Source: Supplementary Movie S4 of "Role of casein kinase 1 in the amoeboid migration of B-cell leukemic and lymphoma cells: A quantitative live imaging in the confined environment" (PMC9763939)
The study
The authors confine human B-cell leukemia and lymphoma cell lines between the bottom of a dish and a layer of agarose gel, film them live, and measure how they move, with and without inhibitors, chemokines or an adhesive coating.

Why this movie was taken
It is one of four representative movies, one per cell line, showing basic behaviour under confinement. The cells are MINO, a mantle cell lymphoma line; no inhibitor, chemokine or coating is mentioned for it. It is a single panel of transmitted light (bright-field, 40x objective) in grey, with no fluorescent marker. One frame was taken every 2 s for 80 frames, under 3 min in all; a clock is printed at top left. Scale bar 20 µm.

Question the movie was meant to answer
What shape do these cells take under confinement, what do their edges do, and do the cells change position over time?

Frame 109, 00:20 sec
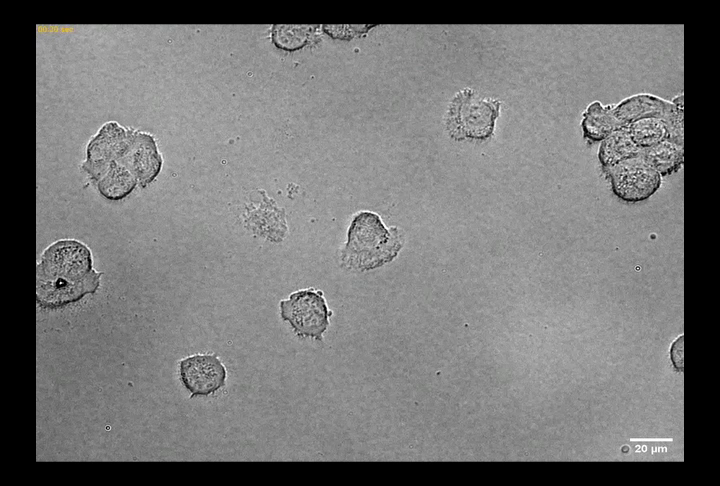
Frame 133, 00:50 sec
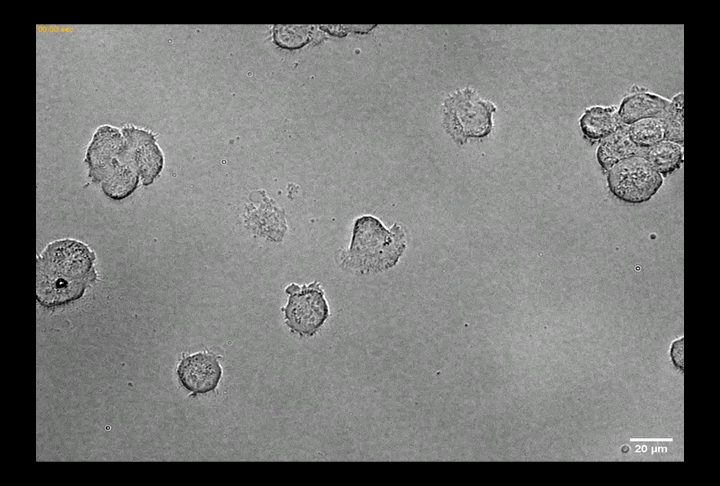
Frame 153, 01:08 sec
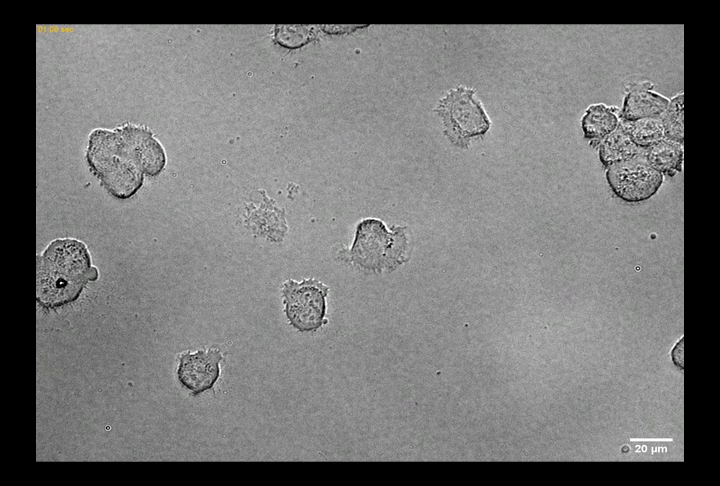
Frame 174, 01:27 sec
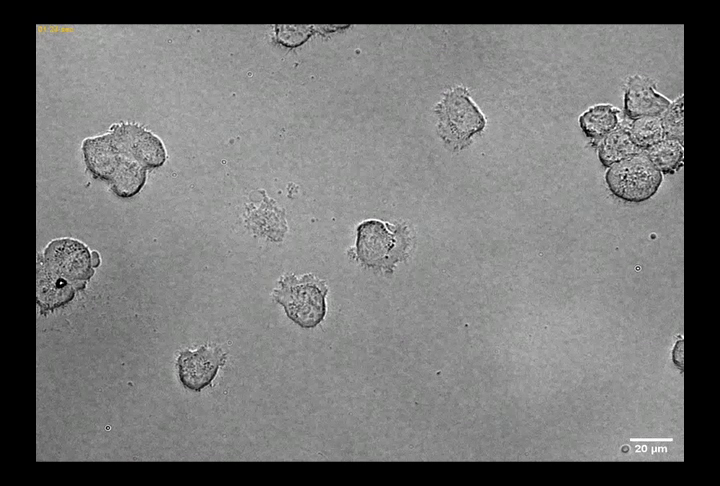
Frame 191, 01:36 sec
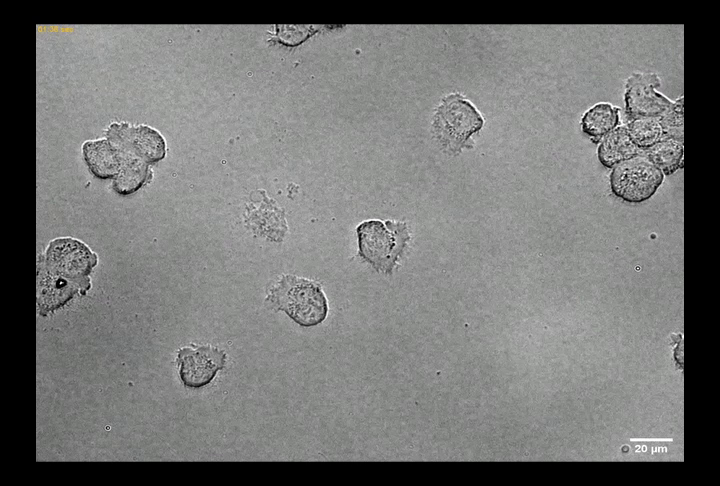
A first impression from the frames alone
Two cells turn a knobby or frothy margin into a fringed sheet at the same site. Seen: the comma-shaped cell has a row of small smooth knobs at its top margin by 121-143 and a fringed sheet there by 153-174. The top cell of the large cluster shows a frothy protrusion around 132-143 and a thin sheet from about 153, which lasts to roughly 210 before drawing back. The edge pair's knobs mostly get reabsorbed instead. Inference: clustered blebs may detach or renew the cortex and seed actin-driven protrusion, while single blebs fail to. The alternative is that the knobs are already small actin ruffles. A repeat in a second, neighbour-contacting cell makes coincidence less likely, but two cases remain few.

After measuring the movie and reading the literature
One cell's knobbly edge becomes a fringed sheet
In one squeezed lymphoma cell a row of smooth bubbles on the edge is replaced within about 30 seconds by a thin fringed sheet at the same place, but this was clear in only one of four sheets whose start could be seen in the movie, so bubbles are not needed to start a sheet.

The claim that knobs turn into sheets fails its most direct check: of four sheet or fringe onsets visible in this movie, scored by eye, one had clear smooth knobs first and three did not; a fifth site is ambiguous. Membrane and actin imaging, and drug tests, cannot be done on bright-field images.

The one positive case is real. Mantle-cell lymphoma cells squeezed under agarose push out smooth round bulges and thin fringed sheets. On the comma-shaped cell small smooth knobs appear on the top margin at frames 107-121 and a larger one at 124-126. By 129-143 outlines are toothed, and from 145 to 169 a fringed sheet occupies the same margin. The old dark edge stays visible inside until about 148, as expected if membrane had lifted off the cortex (inference). Drift is below 0.35 pixel.

Edge tracking gives a 1.9-2.4 um step at 42 s in three of six columns, then 0.11-0.19 um/s. But a cluster column has a similar step, and one comma column shows such a step where nothing happens, so the step is not decisive; the mask measurement does not separate the cells either.

The second cell does not clearly repeat it. At the top of the large cluster a smooth margin acquires faint sub-micron bumps and a fringe that grows into a sheet. No smooth bulge is visible at 2 s intervals, and the clearest columns show ramps. The frothy stage is probably the young sheet, though tiny or brief knobs are not excluded.

That clustered knobs succeed where single ones fail is not supported. A row of small dark projections on the comma cell's lower edge vanishes without a sheet, though these may be spikes. The single left bleb is absorbed, yet the sheet later reaches that flank, about 80 s on.

In other movies one of six cells inspected, a MEC-1 cell, shows knobs followed by a thin sheet at the same edge; three MAVER-1 cells and one HG-3 cell do not.

The paper reports 'highly dynamic protrusive activity' in MINO and Figure 1B shows fringed cells, but the passages read do not give this sequence. Blebs and lamellipodia coexisting and switching quickly are known; confined amoebae show both with these visual signs. What is left is the same-site order in one MINO and one MEC-1 cell, cause untested.

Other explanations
1. The blebs seed the sheet. For: site match, old edge kept inside, similar sequence in one MEC-1 cell, possibly the left pair's lower edge. Against: 3 of 4 onsets had no clear smooth knobs; sequence is not cause. About 15%.
2. The knobs are small actin ruffles from the start. For: bright-field only; toothed outline from frame 129, 4-6 s after the last big knob; step size is within tracker error. Against: round smooth outlines, abrupt appearance, old edge inside. About 10% for the comma cell. For the cluster cell a young ruffle or lamella from the outset is the leading reading, about 75%; sub-resolution knobs, or ones shorter than 2 s, are not excluded.
3. Focus, drift or compression artefact. Against: debris within 0.35 px; duplicate file frames removed. About 2%.
4. Chance overlap, the sheet having spread in from a neighbouring margin. Against: the fringe is first at the knob site, later on the left flank. About 3%.

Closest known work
Nearest opened: PMC3989058 (passages), a review: cells in vivo often form lamellipodia and blebs at the same time, and Walker carcinosarcoma cells switch instantly between them with adhesion. Same: both protrusion types in one cell, fast switching. Left as new: only the same-site order, knobs then sheet, in one MINO and one MEC-1 cell, without molecular evidence.
PMC12687775 (passages opened): confined amoebae use blebs and wrinkled actin-rich lamellar protrusions; smooth actin-free outlines and actin arcs mark blebs. Same visual criteria; differs in organism and has actin staining.
Abstract openings only: PMC2808253 (T cells bleb after nocodazole), PMC7028084 (reduced Arp2/3 triggers blebs in T cells), PMC7007555 (pressed Dictyostelium shift from pseudopods to blebs within 10 s), PMC10110502 (germ cells change protrusion type with tissue). All are switches by condition. Searches 25-27, 29-31 and 39 returned no title or abstract with the exact sequence; full texts were mostly not read.

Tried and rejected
Column threshold edges: thin sheet falls below threshold, jumps of 10-20 um, discarded. Mask gains: recover the left bleb and upper knob of the comma cell, but a 13.6 um2 bottom-left gain lies near a debris spot and the cluster mask leaks into background, so cells cannot be ranked. Edge tracking: slips of 4.8-9 um on several cluster columns and of 6.7 um on comma column 290 at 106 s; 1.9 um steps occur without a visible event, so it does not separate bleb from ramp by itself. First crops were partly off the intended margins; repeated in checks. A blinded count of knob number against outcome was not made.

